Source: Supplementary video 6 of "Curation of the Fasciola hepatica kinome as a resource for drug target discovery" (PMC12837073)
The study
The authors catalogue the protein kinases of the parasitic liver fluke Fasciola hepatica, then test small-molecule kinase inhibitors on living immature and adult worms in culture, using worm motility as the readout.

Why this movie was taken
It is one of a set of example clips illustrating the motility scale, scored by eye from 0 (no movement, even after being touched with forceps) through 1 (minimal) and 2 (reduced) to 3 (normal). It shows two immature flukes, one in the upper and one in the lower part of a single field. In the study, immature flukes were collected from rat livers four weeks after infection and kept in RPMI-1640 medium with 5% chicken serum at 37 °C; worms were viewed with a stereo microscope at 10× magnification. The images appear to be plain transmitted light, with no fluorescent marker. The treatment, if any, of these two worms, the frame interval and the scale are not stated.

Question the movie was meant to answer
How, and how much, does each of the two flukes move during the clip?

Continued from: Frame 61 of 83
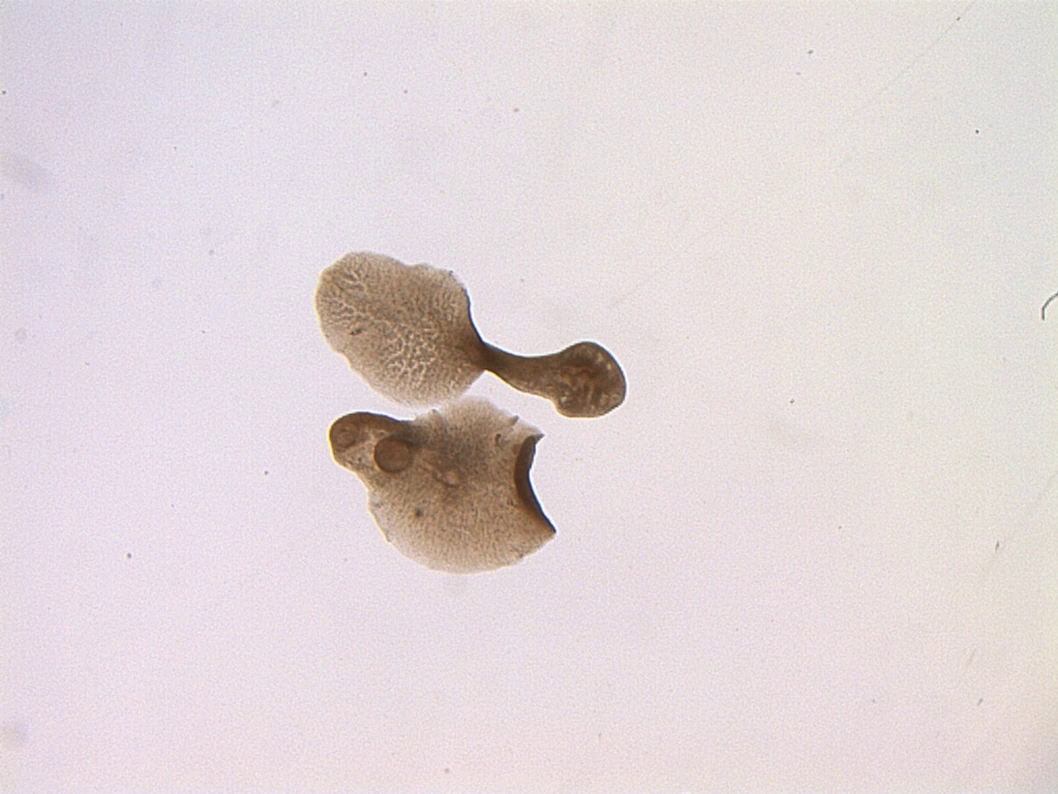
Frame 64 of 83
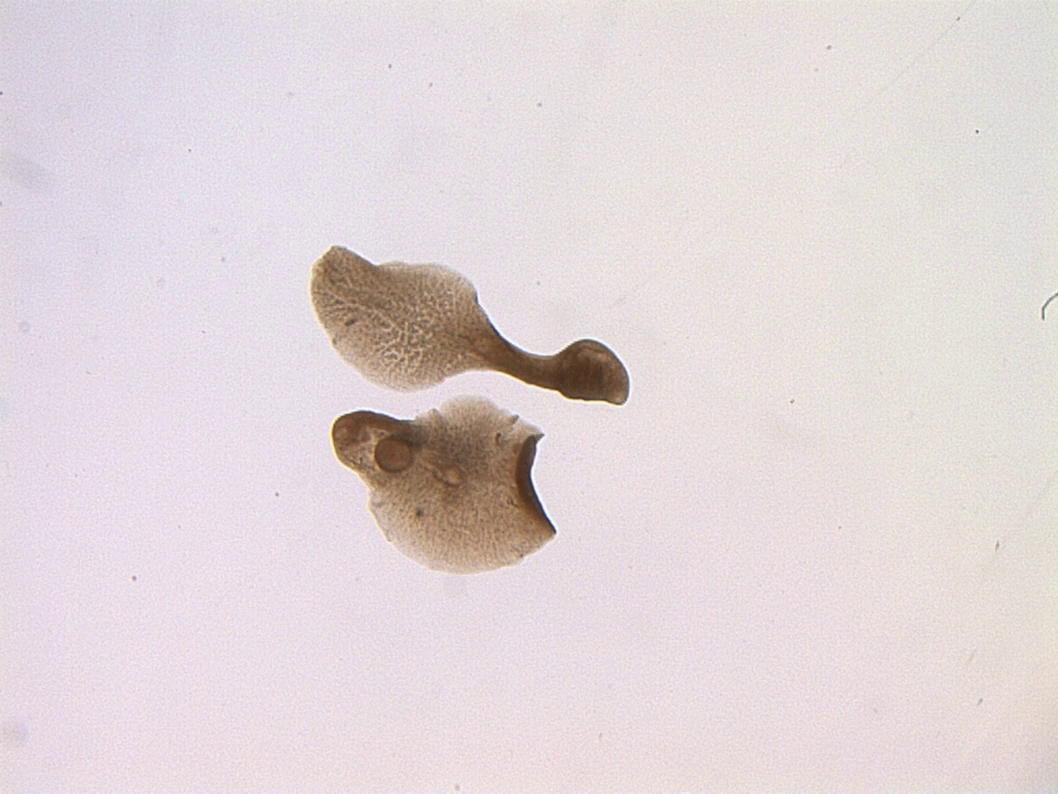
The upper fluke relaxes the base of its neck while keeping the stalk behind the bulb tight, so the narrowest point now lies nearer the tip. This supports a circular-muscle contraction travelling forward, with muscle behind it relaxing: the dark, abrupt junction with the hind body becomes a paler, gradual taper. The bulb narrows and darkens, its neighbour-facing side flattening and its end drawing into a corner. Circular muscle probably now squeezes the bulb too, although folding or rolling edge-on could also thicken the light path. The tip hardly advances.

The hind body becomes longer and narrower, pulling its margin away from the neighbour. Late in the interval, its rear draws out into a point and the far margin hollows behind the shoulder, probably through regional circular contraction plus edge-curling. Because the rear moves against the particle drift, this is muscular reshaping rather than flow. The hind body is thus more active than it first appeared.

The lower fluke shows no clear new movement.

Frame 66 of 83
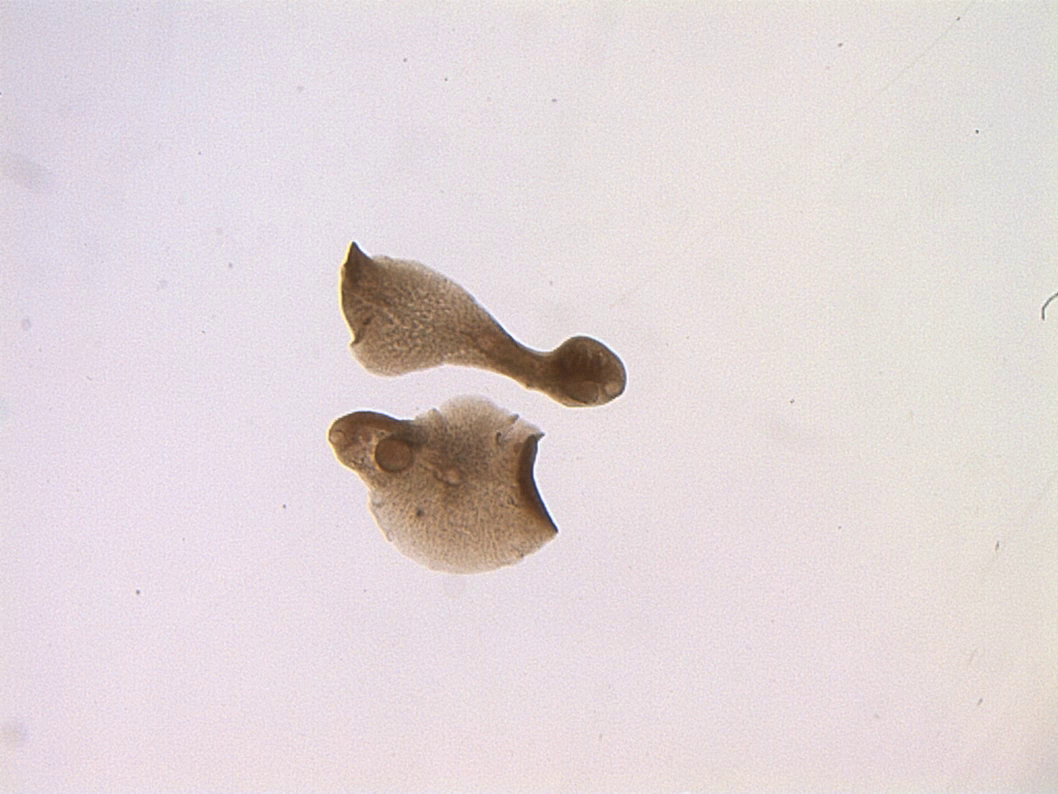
The upper fluke now pulls its hind body toward its head, shortening the whole worm by roughly a tenth. The rear comes forward while the bulb's tip stays almost in place, so longitudinal muscle is probably contracting along much of the body. Drift helps carry the rear forward, as particles move the same way, but it cannot explain the rear margin darkening into a sharp corner with a notch, which is probably edge-curling. The shoulder smooths into the neck, and the hind body narrows and darkens as its branches blur, consistent with thickened or partly rolled tissue. This is the most coordinated whole-body action so far, though without proven sucker grip.

The bulb rounds out as a small pale disc appears at its end, with a larger oval behind it. These may be the oral and ventral suckers, turned into view by twisting; if so, the constriction lies behind both.

The lower fluke reaches its cone very slightly outward and shows the pale oral spot again, a weak uncurling. Its rear crescent also becomes about a fifth shallower and a little paler, so its hind edge is slowly unfolding, by muscle relaxation or by recoil.

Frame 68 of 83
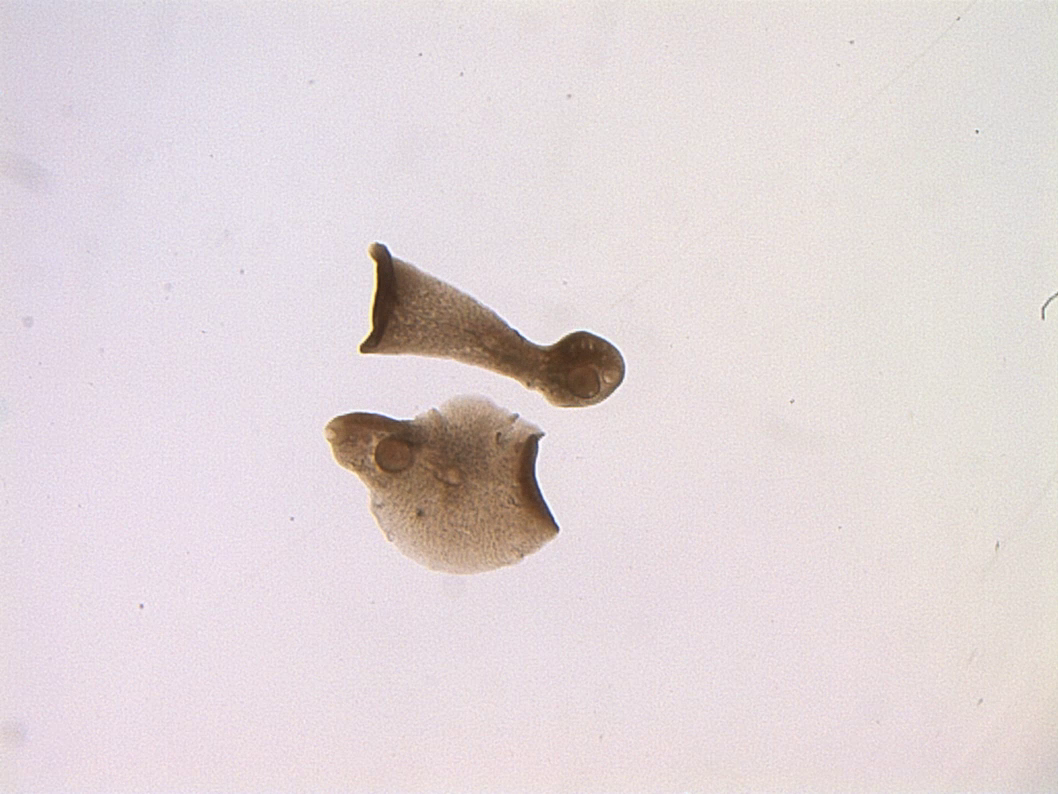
The upper fluke rolls or folds its whole rear edge over, turning the single dark corner into a thick band across the body. The rounded lobe beside its neighbour disappears into this band, and the hind body becomes a straight-sided wedge. Longitudinal muscle probably shortens more strongly on one face, curling the thin margin. The worm loses about another tenth of its visible length, though hidden tissue exaggerates the shortening. The rear advances farther than nearby drifting particles, so flow alone cannot explain it.

The bulb turns its sucker-bearing face into clearer view: a distinct ring, almost certainly the ventral sucker, lies behind the smaller oral sucker. The constriction therefore now lies behind both, so the earlier stalk may have been the front of the hind body rather than mid-cone.

The new band resembles the lower fluke's rear crescent, supporting a fold there too. That fold continues to pale and flatten slightly while the lower cone extends a little farther outward, so both ends of the lower worm are moving slowly.

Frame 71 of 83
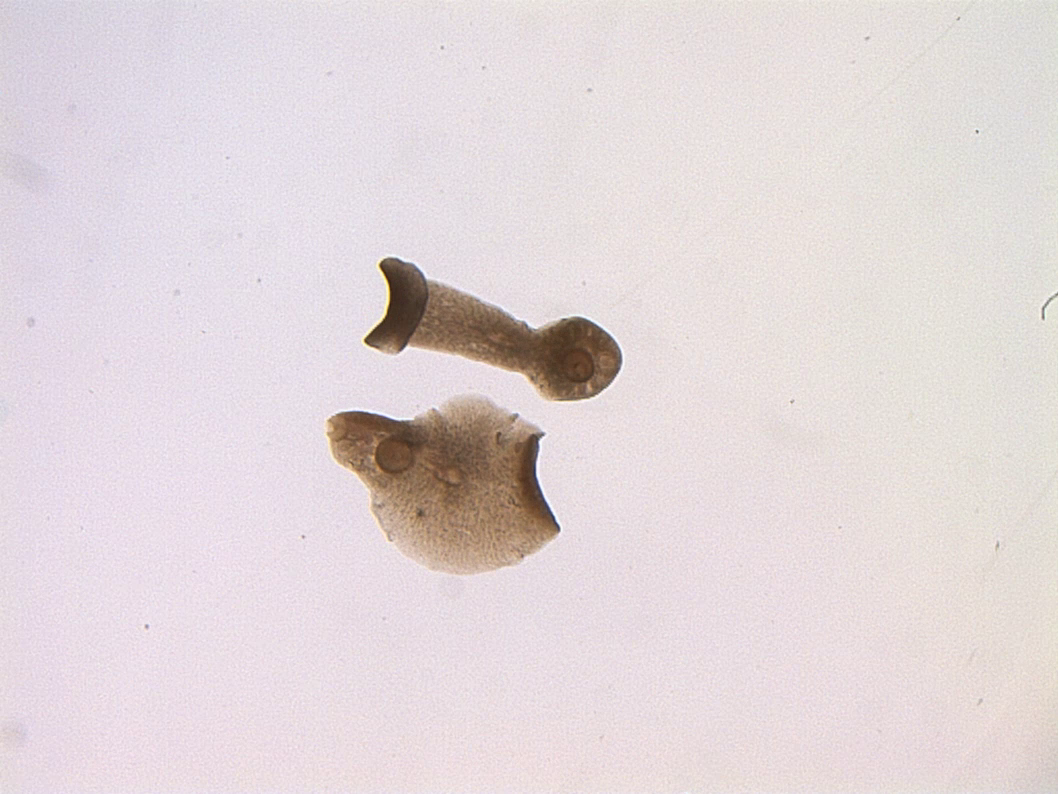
The upper fluke keeps rolling its rear over the body, widening the dark band into a broad, curved cuff with a sharp front edge. That edge advances along the body and visible length falls by about another 7%, as expected if more of the rear is tucked away, although some whole-body shortening may add to it. Longitudinal muscle probably contracts more on the concave face. The exposed hind body narrows from a wedge to a nearly parallel-sided strip, fitting circular contraction plus inward rolling of its margins.

At the same time the fluke relaxes its neck: the constriction widens and the bulb merges into the body, probably as circular muscle lets go. The ventral sucker shifts toward the middle of the bulb and becomes a smaller, rounder ring with a dark centre, while the oral sucker blurs. Twisting would explain this, perhaps with sucker contraction, but grip is not shown. The bulb moves away from the neighbour against particle drift, so this motion is muscular.

The lower fluke slowly extends its cone a little farther and squares off its tip, with the pale oral sucker now at the very end. Its rear crescent keeps its curve but pales slightly.

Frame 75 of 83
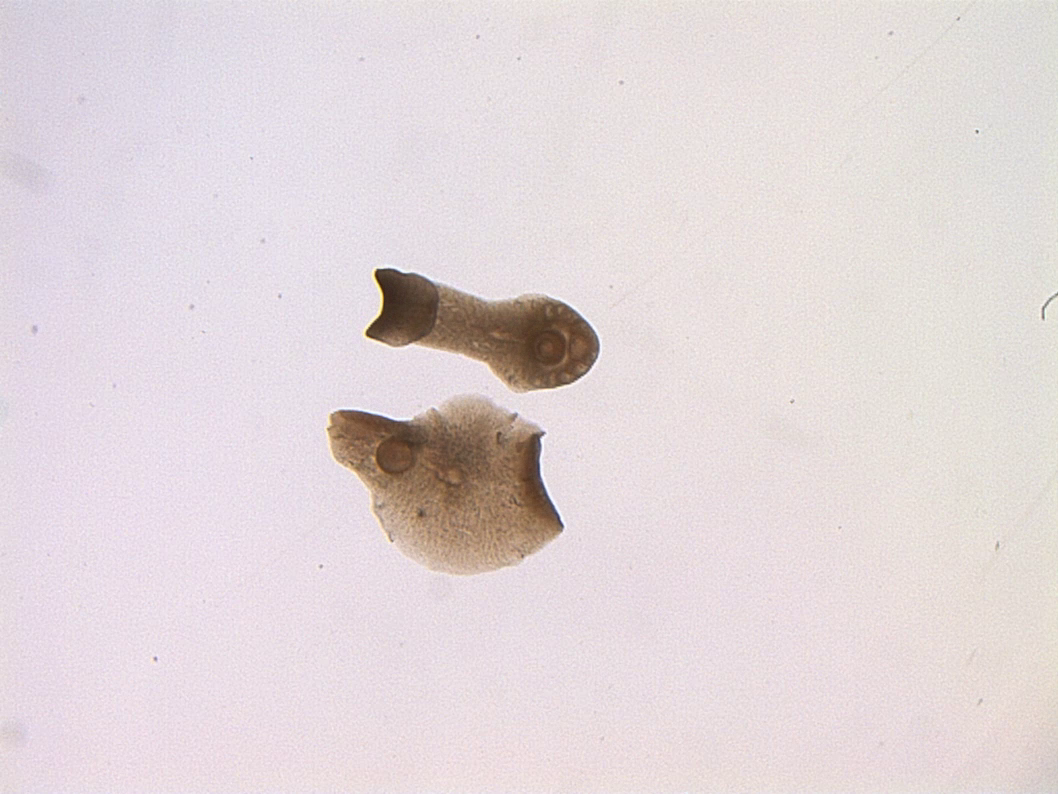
The upper fluke now draws its front end back toward its rolled rear, shortening its visible body by somewhat under a tenth. The tip retreats steadily while the rear margin barely moves, and the bulb shifts away from its neighbour against particle drift, so this is active shortening, probably by longitudinal muscle. The neck's sharp notch softens into a shallow hollow as the waist broadens, consistent with circular muscle continuing to relax there.

The cuff lengthens mainly early, then nearly stops, while its open rear end narrows: folding slows, but circular contraction or further inward rolling probably continues. The ventral sucker shows concentric rings with a pale centre, and the oral sucker reappears ahead, probably as the head turns its face into view or the cups change shape; neither demonstrates grip. Pale spots along the head's margin are probably gut branches.

The lower fluke turns its cone tip slightly, obscuring the oral sucker, and flattens its rear margin clearly: the dark crescent becomes shallower and paler as one corner edges outward, while the ventral sucker stays still. The fold is therefore opening, slowly but over the whole rear edge, so the lower worm's changes are no longer confined to its front.

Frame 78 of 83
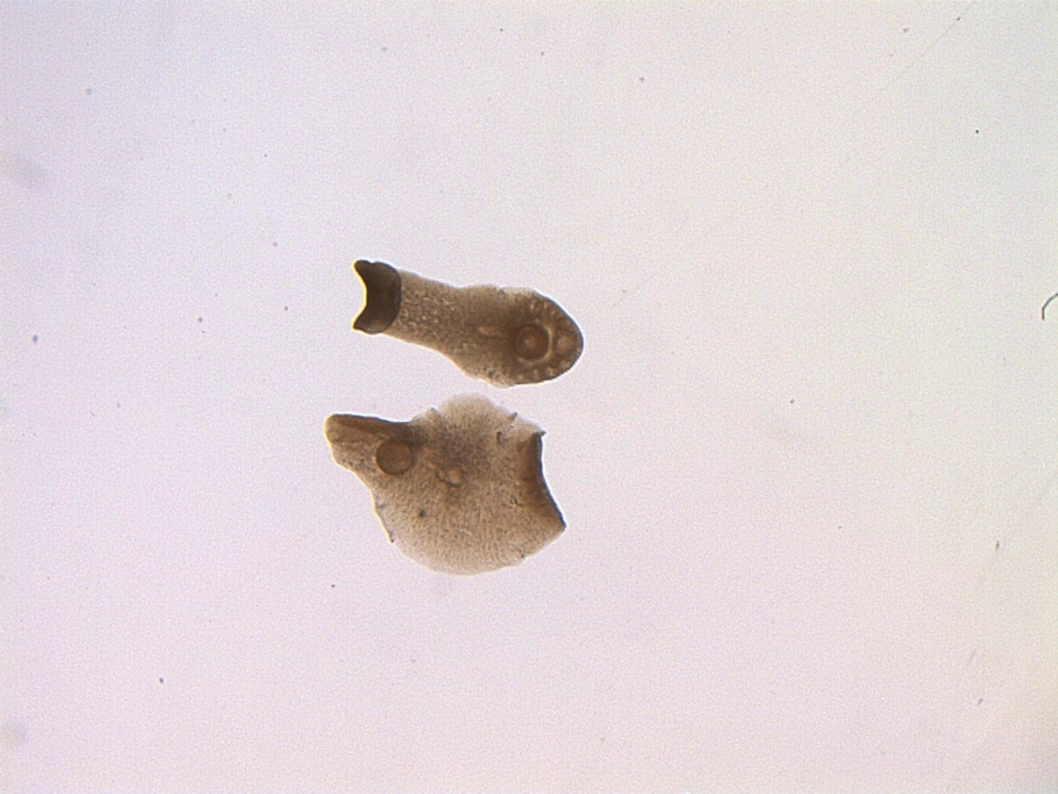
The upper fluke reverses the spread of its rear fold: the dark cuff loses about a third of its length as its front edge retreats, slowly at first and then faster. Concave-face longitudinal muscle is probably relaxing and letting the flap unroll. However, visible body length hardly changes and the cuff darkens, so the folded tissue may instead be contracting or coiling more tightly. Uncovered hind body shows a pale speckled network, probably excretory canals or gut branches.

The neck fills into a smooth taper as its circular muscle probably keeps relaxing, while fine notches on the far margin suggest wrinkling. The two suckers keep their spacing, so the head is stable as the trunk reshapes. Both ends slide rearward against the particle drift, so flow is not the cause, but there is no sign of grip and this is not clear crawling.

The lower fluke rounds its squared cone tip and nudges it slightly outward, with its ventral sucker still. Its rear edge, now nearly straight, goes on paling, so the remaining fold is still thinning.

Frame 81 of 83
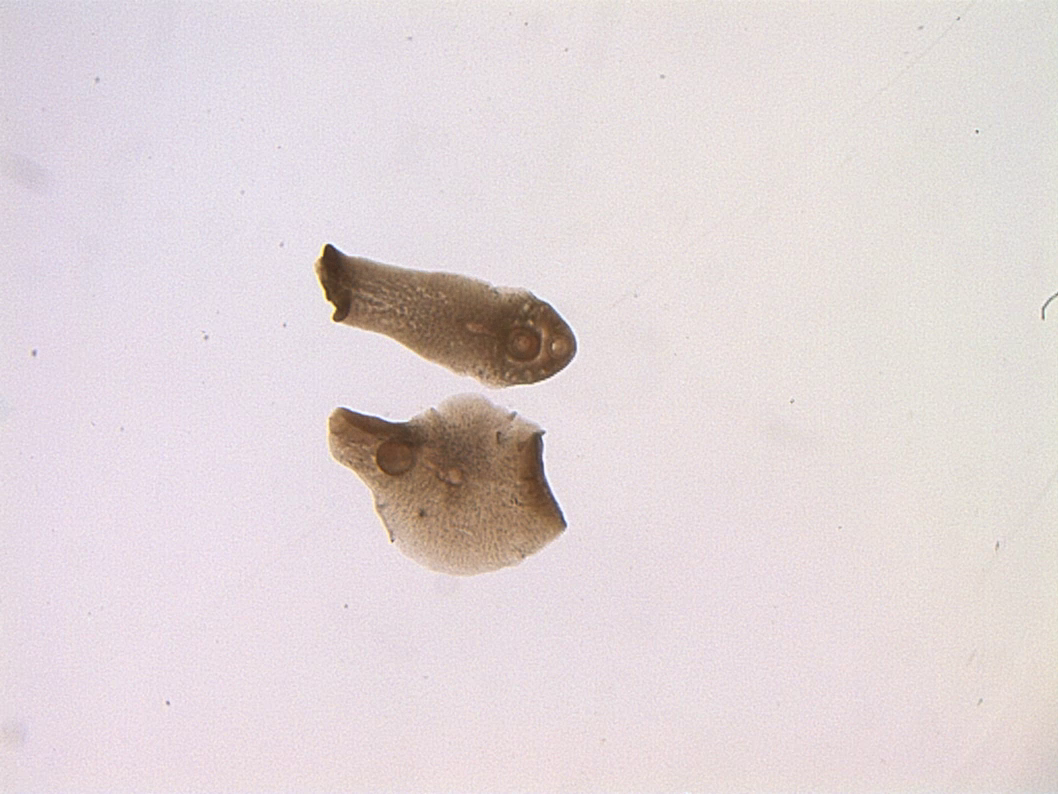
The upper fluke unrolls its rear, steadily pushing the margin backward as the dark cuff shrinks to a thin, ragged band. Visible length grows by over a tenth, and paler tissue emerges at the rear edge late on. This favours unfolding over the tighter coiling I considered earlier. Concave-face longitudinal muscle is probably relaxing, with circular contraction or elastic recoil of the parenchyma pushing the flap out. The trunk's pale speckles become lengthwise streaks, probably excretory canals or gut branches straightening as tissue stretches.

The head slips only slightly rearward, and its suckers keep nearly the same spacing; the oral sucker's pale centre brightens, probably as the mouth opens or turns into view. The rear moves against particle drift, so flow is not the cause. The worm can thus fold and release its trunk as well as probe, a rich repertoire that is at most mildly reduced.

The lower fluke lifts one corner of its cone tip toward its neighbour without clearly extending or shortening it, while its ventral sucker stays fixed. Its rear edge becomes still paler and almost straight. Because both ends now change shape, its motility looks more than minimal.

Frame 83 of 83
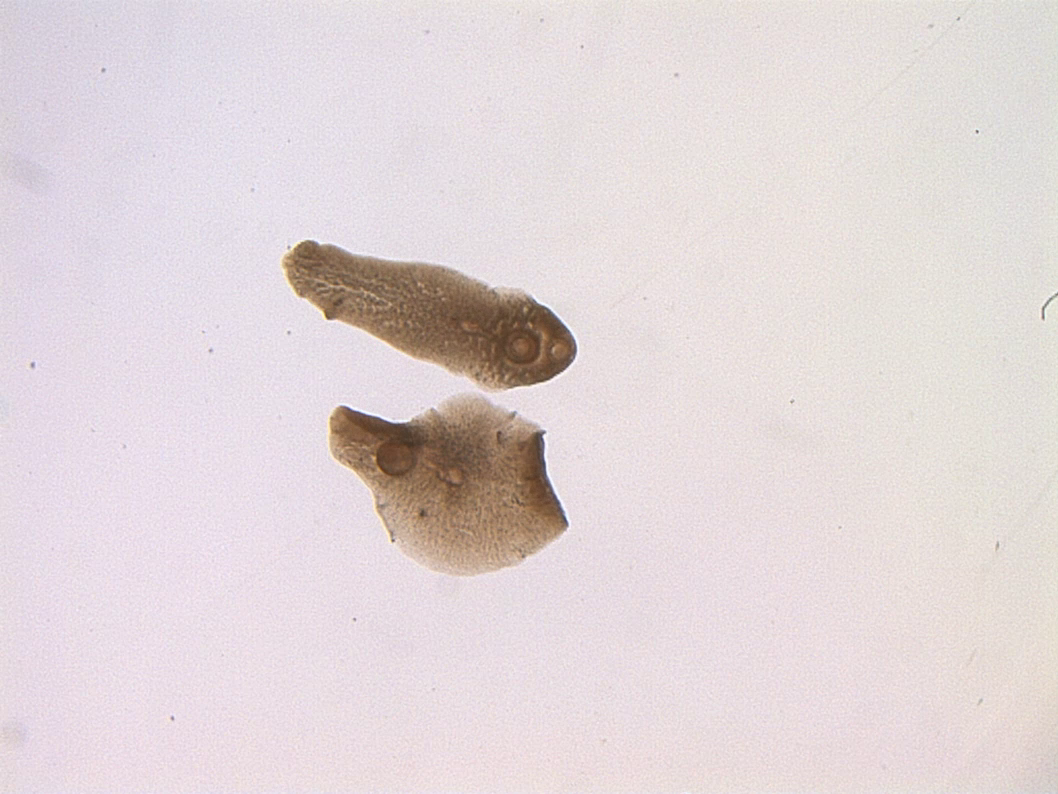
The upper fluke completes its unrolling and lengthens: the dark rear band opens from the middle, leaving two dark corners that then shrink to small remnants, and visible length grows by somewhat over a tenth. The head stays almost in place while the rear moves back against the particle drift, so this is active or elastic re-extension, not flow or crawling. Concave-face longitudinal muscle is probably relaxing while circular muscle keeps the trunk narrow. Pale streaks run lengthwise and converge into the newly exposed tail, a layout that suits excretory canals draining rearward, although gut branches are possible. The fold was therefore a reversible posture, not damage.

The lower fluke barely moves now, but its rear edge is almost straight and paler than before: its crescent, deeply concave at the start, has nearly opened out. It too was a releasable posture, freed far more slowly, by relaxation or passive recoil.

Overall, the upper worm extends, bends, twists and folds repeatedly and looks close to normal, while the lower moves slowly at both ends and best fits reduced motility, score 2. Without known treatments, neither drug effect nor simple rest can be inferred.

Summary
The flukes move by muscle acting on soft parenchyma: circular muscle narrows and lengthens the body, longitudinal muscle shortens or bends it, and diagonal muscle probably adds twist. Coordination is presumably neural. Times are frame numbers because the interval is not stated, and the frames are not evenly spaced.

The upper fluke bends its front end toward its neighbour and draws it into a probe (frames 1–33), then swings it the other way and hooks its tip (37–52). It then packs the front into a bulb behind a slender stalk (56–61). From frame 66 it shortens and rolls its rear into a thick cuff (clear at 71), then releases the roll and re-extends as a narrow strip (78–83). It reshapes vigorously without clear crawling or proven grip.

The lower fluke makes small, slow turns of its cone, then gradually extends it (66–76). Its rear crescent opens from deeply concave (1) through slightly shallower (33, 61) to almost straight and paler (83), with most of the opening after about frame 55. The fold is therefore not permanent, and relaxation or recoil may have opened it.

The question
The movie answers it clearly for the kind and contrast of movement, but only partly for exact scores. Over ten frames the upper worm's outline typically changes by about 30% of its body area, the lower's by about 5%. In the same study's clips of immature flukes, the two normal worms (score 3) change by about 23% and 54%, while the two score-1 worms change by less than 1%, only at their front tips; this comparison assumes similar frame intervals. Over its whole clip the lower worm departs up to 14% from its starting outline, against about 1% for the score-1 worms. The lower worm therefore moves more than minimally and best fits 2 (reduced). The upper worm lies within the normal range, so on movement alone I would give it 3. The companion immature clips illustrate 3, 1 and 0, so this one is probably the authors' example of 2; if that covers both worms, the upper shows how variable that score is. Neither worm scores 0 or 1. Without treatment information the contrast cannot be attributed to an inhibitor.

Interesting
First, both flukes fold their rear edge, but the upper one forms and releases its fold within frames 66–83 while the lower one's opens across the clip. Worms in the normal clip also fold their rear edges, so folding is not itself a sign of damage. The lower worm may have prolonged muscle tone or slow passive recoil. Its opening gathers pace as the worms, in contact from about frame 30, separate near 61, so touch might matter too. The difference in speed is well supported, the cause is not. Longer side-view recordings of single worms, then a muscle relaxant, could separate these.

Second, the upper fluke's narrow stalk (frames 61–64) probably lies behind both suckers, with the narrowest point shifting forward as its base relaxes. This could be a regional peristaltic wave that helps push the head through liver tissue. In younger juvenile flukes, normal motility was described as circular-contraction waves running from front to back (PMC4730779), so a forward-moving constriction would be a different pattern. I am moderately confident in the shift, less in its function, since the body also rolls. Tracking tissue marks, mapping muscle with phalloidin and filming worms in a soft gel would test it.

Third, each fluke has a pale oval just behind its ventral sucker (frame 1; both also at 83). It may be a developing reproductive structure, since the adult Fasciola uterus lies behind and above that sucker (PMC9333743), but a gut loop is possible; my confidence is low. Carmine staining with confocal sections, plus EdU labelling of dividing cells, could identify it.

